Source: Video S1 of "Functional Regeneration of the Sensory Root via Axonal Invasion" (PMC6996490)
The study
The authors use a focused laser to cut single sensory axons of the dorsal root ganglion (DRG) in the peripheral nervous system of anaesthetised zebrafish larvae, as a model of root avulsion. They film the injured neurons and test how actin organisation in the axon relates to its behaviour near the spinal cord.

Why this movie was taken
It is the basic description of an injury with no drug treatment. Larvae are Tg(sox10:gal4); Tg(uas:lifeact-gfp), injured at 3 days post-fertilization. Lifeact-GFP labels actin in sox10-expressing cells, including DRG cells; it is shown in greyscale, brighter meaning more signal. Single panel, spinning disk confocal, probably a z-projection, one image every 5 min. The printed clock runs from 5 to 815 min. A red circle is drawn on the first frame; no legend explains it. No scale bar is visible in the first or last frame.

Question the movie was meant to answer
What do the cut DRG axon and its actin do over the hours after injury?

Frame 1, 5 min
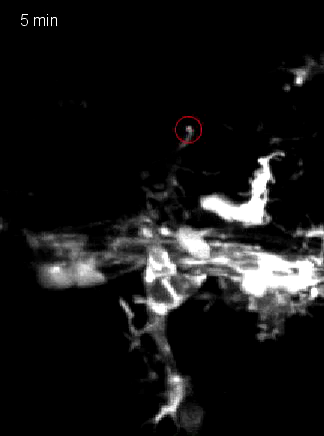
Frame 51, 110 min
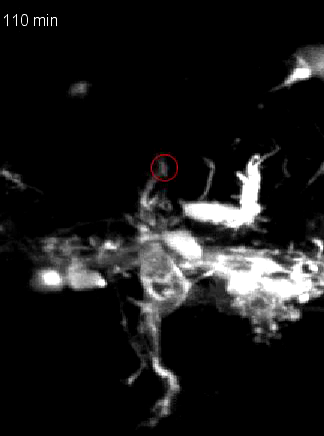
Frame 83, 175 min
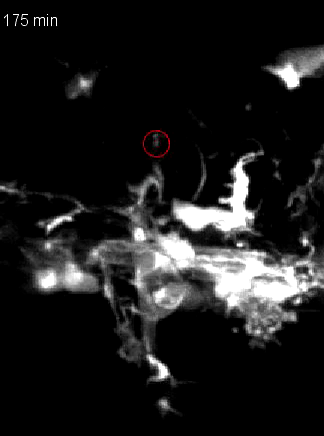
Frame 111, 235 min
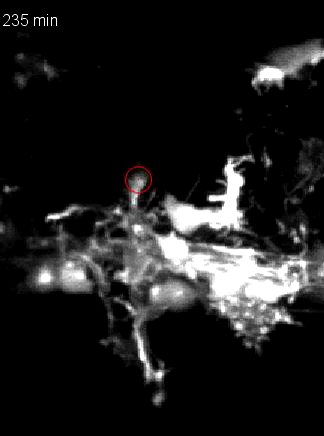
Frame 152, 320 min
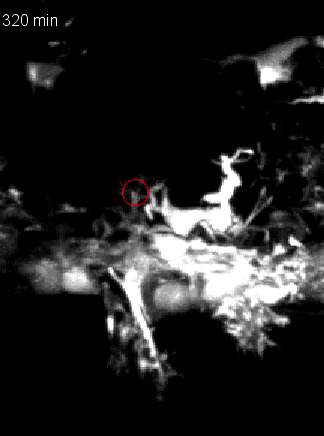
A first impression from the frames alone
The regrowing axon reaches the same dorsal level twice and is lost from it both times, as if it meets a fixed limit. Seen: the tracked ending returns to about its 5 min level at 165 min and again at 465-475 min, and it falls back within minutes both times. Allowing for the slow sideways drift of the neighbouring bent cell, the two arrival points are also broadly similar. Inference: growth capacity is kept, and what fails is crossing or anchoring at one place, such as a closed entry zone, a glial barrier or poor adhesion. The cord boundary is unlabelled and the tip-to-stump link is often invisible, so a detached fragment or tracking switches remain possible.

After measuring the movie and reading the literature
Regrowing nerve tip: two rises, different heights
In one movie of one cut sensory nerve, a bright tip rises toward the spinal cord at about 165 and 470 minutes and falls back both times, but the two rises end at different heights and the second starts from a separate spot that had sat in place for two hours, so a fixed barrier level is not shown.

The decisive tests come first, because they cannot be run here: no label marks the cord boundary or the single injured neuron, no scale is given, and no second movie is certainly of an untreated injured axon. What follows concerns two rises of one ending in one movie.

After its cut, the ending draws back toward the ganglion and then signal rises toward the presumed entry zone twice, near 170 and 465-470 min. A kymograph made without the authors' red circle shows both. The first reader was right about that, and right that the first rise returns to about the starting level (within 1.5-6.5 px).

The same level twice does not hold. The tissue drifts, and landmarks drift by different amounts. With five references and three thresholds, the second summit is higher in 15 of 15 combinations, by about 11-15 px, against edge scatter of 0.4-1.5 px and excursions of about 45-57 px. Nor is the loss immediate: the first summit is held for about 25-30 min, and after the second the spot plateaus above the stump for over an hour.

The second rise also has a different origin. A separate spot appears above the stump at 335 min and hardly moves until 455 min. The circle jumps from stump to spot, back to the stump at 385 min although the spot has not moved, and to the spot again by 400 min. These switches create a false retraction and regrowth in the track. The spot is detached at 46 of 47 time points, and its link to the stump at 460 min breaks at a slightly higher threshold. It may be a growth cone on a dim neurite, a fragment or another cell's process. If it is not this axon, only one rise remains.

The simplest account is the paper's: the axon can extend but does not keep its hold near the cord. The text describes one re-extension, but the DMSO trace in Fig. S1D has two peaks and Fig. 1D several, so repeated attempts are already plotted. In mice, root axons stop at this zone and stay.

Evidence against my reading is that in the drug co-treated movie 11 of 12 peaks cluster in a narrow band, as a limit would predict. A boundary therefore remains possible, with scatter from projection or a thin process reaching beyond it. This movie does not show it. The cause of each fall is untested. The loose end is the spot's bright run of about 100 min, longer than the paper's 26-41 min averages, but its identity is unknown.

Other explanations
1. One fixed boundary stops the axon, with height scatter from tilt, projection or a thin process reaching past the growth cone. FOR: the paper shows failure at the glia limitans; 11 of 12 peaks cluster in other3; summit two is a thin upward spike. AGAINST: unequal summits, well above edge scatter. Likelihood about 0.25; not excluded.
2. The spot at 335-565 min is a detached fragment or another sox10 cell's process. FOR: detached at 46 of 47 time points; at the one joined time point (460 min) the link holds only at thresholds 18 and 25 and breaks at 30 and above. AGAINST: a link is visible at frame 219, it joins the stump region from 570 min, and a dim neurite can fall below the display floor. Likelihood about 0.35. If true, the second 'attempt' of this axon disappears; it does not exclude the first explanation for the first rise.
3. Focus or animal movement. AGAINST: neighbours shift a few px vertically while the tip moves about 45 px. Likelihood under 0.05.

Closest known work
PMC6996490 (opened; all four main figures and S1-S2 viewed) is the nearest: same injury and failure, with a two-peak trace in Fig. S1D; it does not test whether maxima coincide. Left as new: only that in this one movie the two maxima differ and the circle changes target, which corrects a reading of the movie and is not a biological finding.
PMC6362287 (passages opened): uninjured zebrafish pioneer axons concentrate actin at the DREZ and cross it; same place and reporter, but development and success.
PMC8139830 (passages opened): mouse dorsal root axons stop at the DREZ and stay immobilised, citing Di Maio et al. 2011; same barrier, but no withdrawal and retry. Di Maio 2011 itself was not found in the search and not read.
PMC4932115 (abstract only): failure to cross the DREZ after rodent root crush.

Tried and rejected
Correcting by one landmark only: rejected, because landmarks drift by different amounts; five references and three thresholds were used instead. Taking the red circle as truth: rejected after the target switches. Using other2 or other4 to test a limit: rejected, no repeated withdrawal. Micrometres: no scale in the movie. The third strand falls outside the bent-cell corridor, so its height is given with other anchors only. Taking the 460 min link as proof of continuity: rejected, because it breaks at threshold 30.

